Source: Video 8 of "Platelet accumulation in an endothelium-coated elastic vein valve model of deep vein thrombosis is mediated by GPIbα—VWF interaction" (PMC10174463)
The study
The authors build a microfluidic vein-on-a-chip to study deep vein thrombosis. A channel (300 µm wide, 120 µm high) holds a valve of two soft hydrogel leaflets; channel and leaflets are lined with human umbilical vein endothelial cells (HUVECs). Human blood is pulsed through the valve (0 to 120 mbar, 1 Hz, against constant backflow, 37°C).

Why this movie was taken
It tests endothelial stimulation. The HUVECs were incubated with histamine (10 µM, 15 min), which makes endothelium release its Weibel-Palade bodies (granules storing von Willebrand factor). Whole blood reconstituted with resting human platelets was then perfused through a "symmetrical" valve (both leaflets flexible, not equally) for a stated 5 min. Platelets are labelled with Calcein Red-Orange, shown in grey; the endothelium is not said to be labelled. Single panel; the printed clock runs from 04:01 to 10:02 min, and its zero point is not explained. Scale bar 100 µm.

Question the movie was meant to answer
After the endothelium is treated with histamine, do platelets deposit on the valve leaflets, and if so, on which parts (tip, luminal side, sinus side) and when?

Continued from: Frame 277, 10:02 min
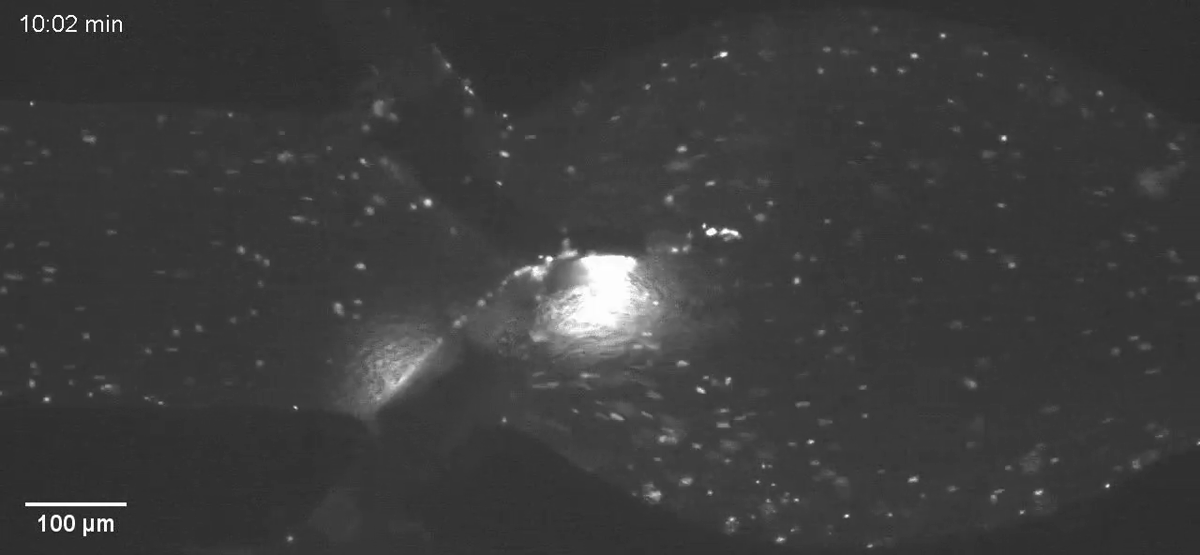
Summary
The valve's flexible leaflets let pulsed blood through a slit and shelter recirculating blood in the sinuses. At 04:01 a platelet aggregate already occupied one leaflet's tip, with platelets beaded along its luminal edge. Flow rose and fell every ten frames. Free platelets can be followed from frame to frame in each trough, so this is probably the stated 1 Hz pulse filmed at about 0.1 s per frame; companion movies with other clock rates also show ten frames per pulse. The printed clock, which makes it 13 s, then does not measure time within a recording.

The movie joins six short recordings. At 04:22, 05:41, 06:46, 07:52 and 08:58 nearly resting free platelets are all replaced between two frames. The tip aggregate's loss, its return, the dense sinus mass and its neck to the tip each appear at one of these joins, so their course was not filmed, and other structures changing in the same steps suggest refocusing too. Within recordings the deposits mostly swing with each pulse and return. Two slower changes stand out: a patch about 30 µm across disappeared from the aggregate between 07:20 and 07:27, and the dense core enlarged by some 20% between 08:20 and 08:45. The opposite leaflet gained little.

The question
Yes, platelets deposit on the histamine-treated valve, chiefly at one leaflet's tip and on its sinus side. The tip aggregate and luminal row are present at 04:01; the sinus side holds haze at 05:11 and a dense mass from 07:52 to 10:02. The luminal side keeps a thin row, plus a basal deposit strong from 05:41 whose visibility varies with flow. The opposite leaflet carries only small clusters.

The movie answers partly: location is clear, onset is not, because deposition precedes 04:01, the clock's zero is unexplained and the gaps between recordings are unknown. Nor can it show that histamine caused the deposition. In Supplementary Video S1, unchallenged platelets, with no histamine mentioned, also collect on both leaflet tips, so tip deposition alone is not a histamine signature. VWF is not labelled.

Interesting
First, big changes fall in the gaps, so growth, shedding and refocusing are hard to separate. Confidence is high for the joins, low for the mechanism. The loss at 07:20–07:27 is the best candidate for real shedding, since it lies inside one recording. Earlier valves of this kind showed a tip aggregate growing quickly and then detaching (PMC7497694). Continuous volumetric imaging with downstream embolus counting would test it.

Second, one leaflet collected most platelets although both shared the blood and histamine. In the earlier device, equally stiff leaflets gathered platelets at the tips and unequal ones in a sinus (PMC7497694), so unequal flexibility is plausible here; patchy endothelium or chance could do the same. The asymmetry is clear, its cause uncertain. Replicate valves with exchanged leaflet stiffness, flow mapping, and VWF and VE-cadherin staining would separate these.

Third, the swinging mass had a continuous neck from 08:58, which could mean a maturing thrombus stiffened by platelet bonds, fibrin or contraction. Confidence is low to moderate, since the neck appears at a join and overlap in depth could mimic it. Fibrin labelling, αIIbβ3 or myosin inhibition, and strain measurement over matched flow phases would test it.

